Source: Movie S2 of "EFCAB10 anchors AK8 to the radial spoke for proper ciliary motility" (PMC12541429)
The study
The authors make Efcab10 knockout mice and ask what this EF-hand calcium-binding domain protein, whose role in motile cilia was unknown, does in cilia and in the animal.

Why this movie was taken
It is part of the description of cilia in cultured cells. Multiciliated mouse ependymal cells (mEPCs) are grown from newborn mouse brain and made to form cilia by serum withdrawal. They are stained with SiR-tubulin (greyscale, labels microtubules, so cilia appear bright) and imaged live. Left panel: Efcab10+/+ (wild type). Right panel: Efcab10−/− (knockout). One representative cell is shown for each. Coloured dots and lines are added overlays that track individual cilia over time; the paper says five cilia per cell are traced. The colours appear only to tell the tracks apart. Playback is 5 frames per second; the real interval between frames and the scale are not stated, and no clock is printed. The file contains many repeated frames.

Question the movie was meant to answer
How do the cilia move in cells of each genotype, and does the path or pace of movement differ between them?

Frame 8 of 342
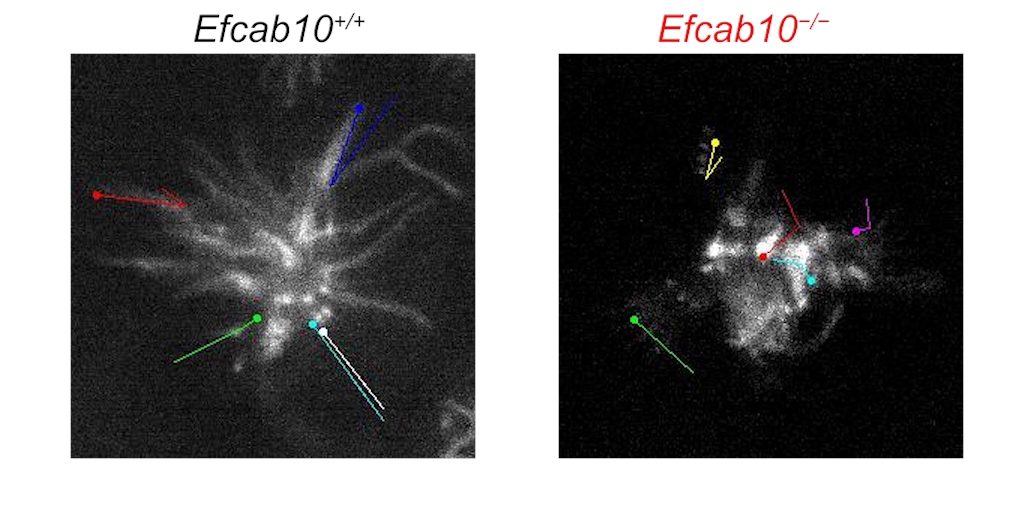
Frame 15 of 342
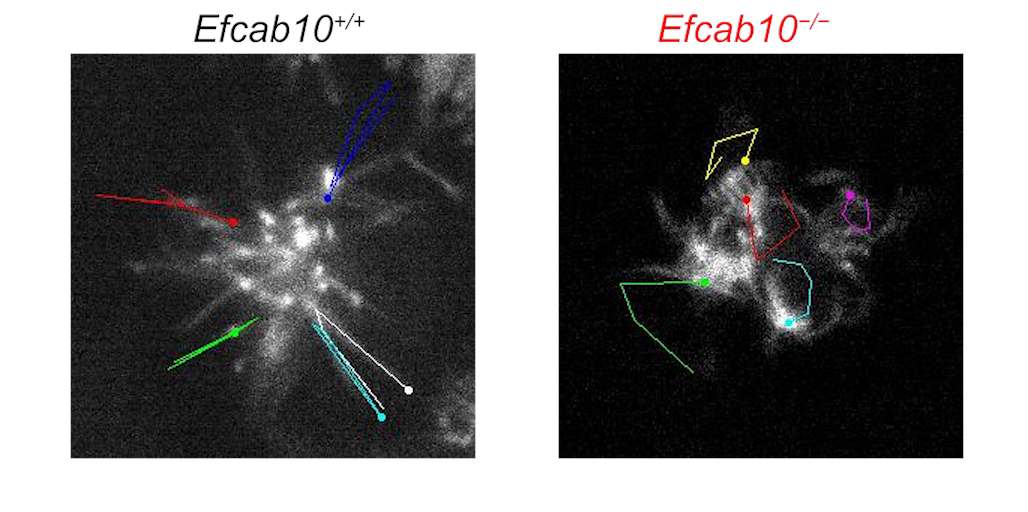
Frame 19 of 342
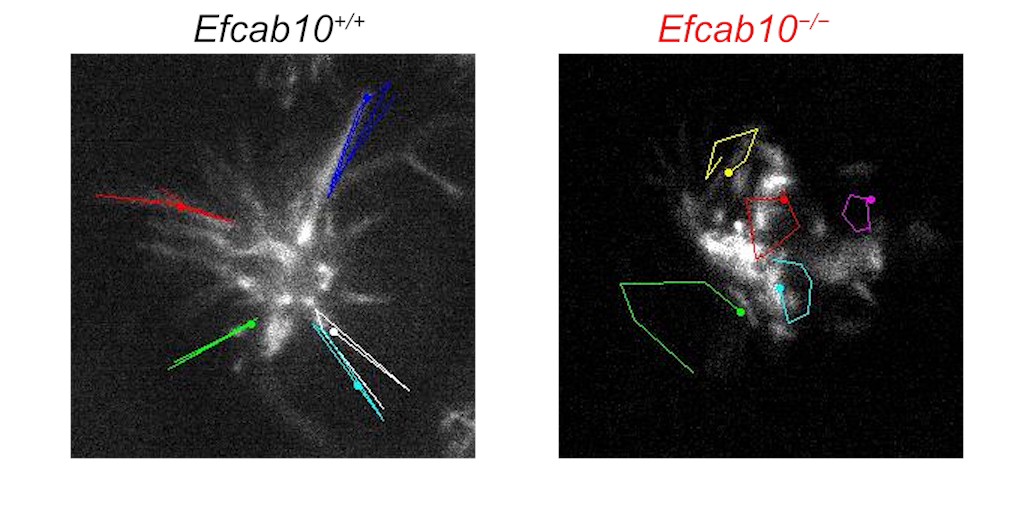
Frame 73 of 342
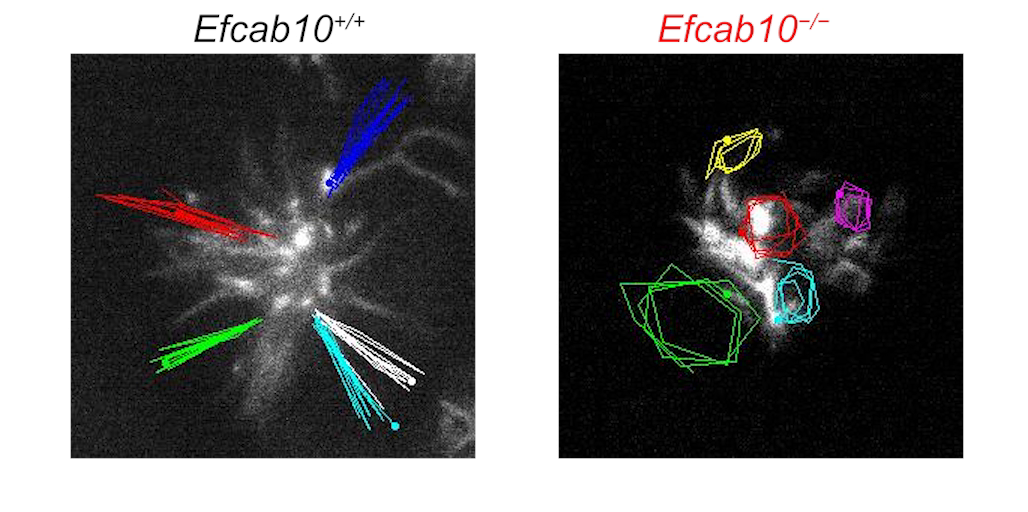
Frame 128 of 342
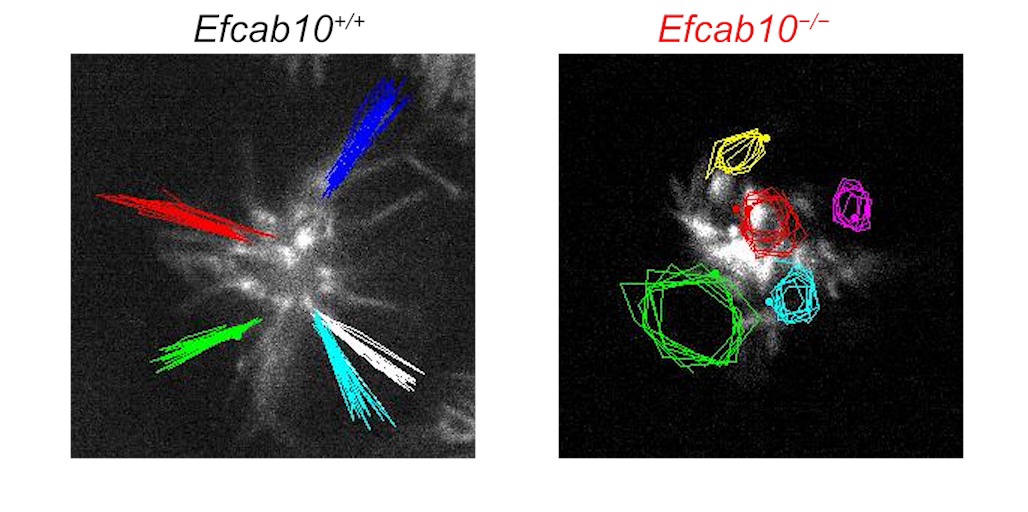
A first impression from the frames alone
The beat changes form without EFCAB10: narrow to-and-fro strokes become closed loops that persist for the whole movie. Seen: every wild-type track retraces a narrow fan, and every knockout track closes around a nearly fixed centre and keeps doing so. Bowed shafts in the knockout tubulin signal support this independently of the overlay. Established: planar beating needs dynein activity to alternate between opposite sides of the axoneme, and defects in the central pair or radial spokes can give rotary beats. Inference: EFCAB10 helps confine dynein switching to a plane and is not needed for force or rhythm. Wholesale loss of dynein arms would predict near-immotile cilia, not sustained circling.

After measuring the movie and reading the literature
Cilia lacking EFCAB10 circle instead of beating flat
In the one knockout cell shown, 5 of 5 traced cilia go round in loops, more slowly than the 5 of 5 narrow to-and-fro strokes in the one wild-type cell; the source paper reports exactly this, and radial spoke and central pair defects were already known to do it.

What could not be shown comes first. There is one cell per genotype, the tracks were placed by hand, and the lines hide the pixels needed to prove the loop shape independently. Dynein switching, calcium dependence and rescue are untested in the movie and in the text I read.

A motile cilium normally sweeps to and fro in one plane, helped by radial spokes and the central pair, which regulate the dyneins. Within the limits above the observation holds. The file has 100 distinct frames. In the wild-type cell 5 of 5 tracks are narrow, width 8-16% of length; in the knockout cell 5 of 5 are open, 55-90%. The four colour-tracked wild-type paths and all knockout paths stay separate in each half of the movie and at three detection thresholds. All five knockout tracks advance clockwise as displayed, less strongly in the second half. With the overlay masked, the wild-type cell oscillates at 0.33 cycles per frame and the knockout at 0.19, about 28 and 16 Hz if frames are 12 ms apart, which I inferred from Fig. 2D. Tubulin is brighter beside the dot at the tracked moment in 5 of 5 knockout tracks, but weakly in two, and one wild-type track goes the other way.

The Ak8 movie agrees in part: 5 of 5 wild-type tracks narrow, 2 of 5 knockout tracks looped, without clear tubulin support for those loops.

The likely explanation is failure of spoke and central pair control. EFCAB10 anchors AK8 to the spoke and AK8 leaves the cilium without it. About 37% of axonemes are abnormal, fewer than the roughly 70% scored as rotating. RSPH1 and RSPH4 persist, so the spoke is not lost, and AK8-deficient airway cilia rotate with normal ultrastructure; central pair loss is therefore not the only cause. The reader's idea that EFCAB10 helps keep the beat planar is supported; confinement of dynein switching is inference; 'not needed for rhythm' is too strong, because the beat slows. About a fifth of knockout scores are planar, so the effect is not universal.

None of this is new. The text, Fig. 2D-E and Movie S2 report it. Earlier work describes rotation, including clockwise, in Rsph4a knockout ependymal cilia and rotatory beat in cultured Wdr47 knockout ependymal cells. A shared turning direction in 7 of 7 loops from two cells was not found in the source text, but it matches Rsph4a and the orientation is unstated. I score the finding low.

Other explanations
Viewing angle (wild type from the side, knockout from above): the cells may differ in view and I could not test it. A single planar stroke does not project to a filled circle, though a curved stroke could give an ellipse; the lowest knockout ratio, 0.55, is the most exposed. Against: all 10 wild-type tracks over two movies are at or below 0.18 and no wild-type score is rotating in 90 cells (Fig. 2E). 6%.

Undersampling: about 3 points per wild-type beat and 5.3 per knockout cycle. A circle sampled three times per turn gives a triangle, not a line. 2%.

Overlay or selection bias: five cilia chosen and placed by hand; shape not shown without the overlay; tubulin support weak for 2 of 5 knockout tracks and reversed for one wild-type track. Against: overlay-masked slowing and paper-wide scores. 7%.

Secondary ill health of the culture: against, basal body and cilia numbers are unchanged (Fig. 2C). 5%.

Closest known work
PMC12541429 (source, opened): identical finding, nothing left as new.

PMC7147805 (Rsph4a knockout mouse, opened): nearest earlier paper. Ependymal cilia change from planar to irregular motion including clockwise rotation; trachea clockwise, oviduct anticlockwise. Differs: different spoke protein.

PMC8490363 (Wdr47 knockout, opened): also cultured mEPCs; central pair loss gives rotatory beat at similar frequency, and GFP-Wdr47 restores planar beat. Differs: no slowing.

PMC13519318 (AK8 deficiency, later letter, opened): rotatory beat in some fields of patient airway cilia and in respiratory cilia of another Ak8 knockout, with normal ultrastructure; cites the source.

PMC4049301 (RSPH1 and central pair agenesis; abstract only).

Left as new beyond the source: nothing established.

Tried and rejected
Phase locking between knockout loops: coherence 0.11-0.44 with no matched null, no claim. Overlay-free phase winding: rings mostly covered, signs inconsistent, also large in some wild-type rings; not counted. First tubulin-under-dot test failed for lack of uncovered pixels, replaced by a ring test. Split-half and threshold check run on request: shape difference held, direction weaker in the second half.

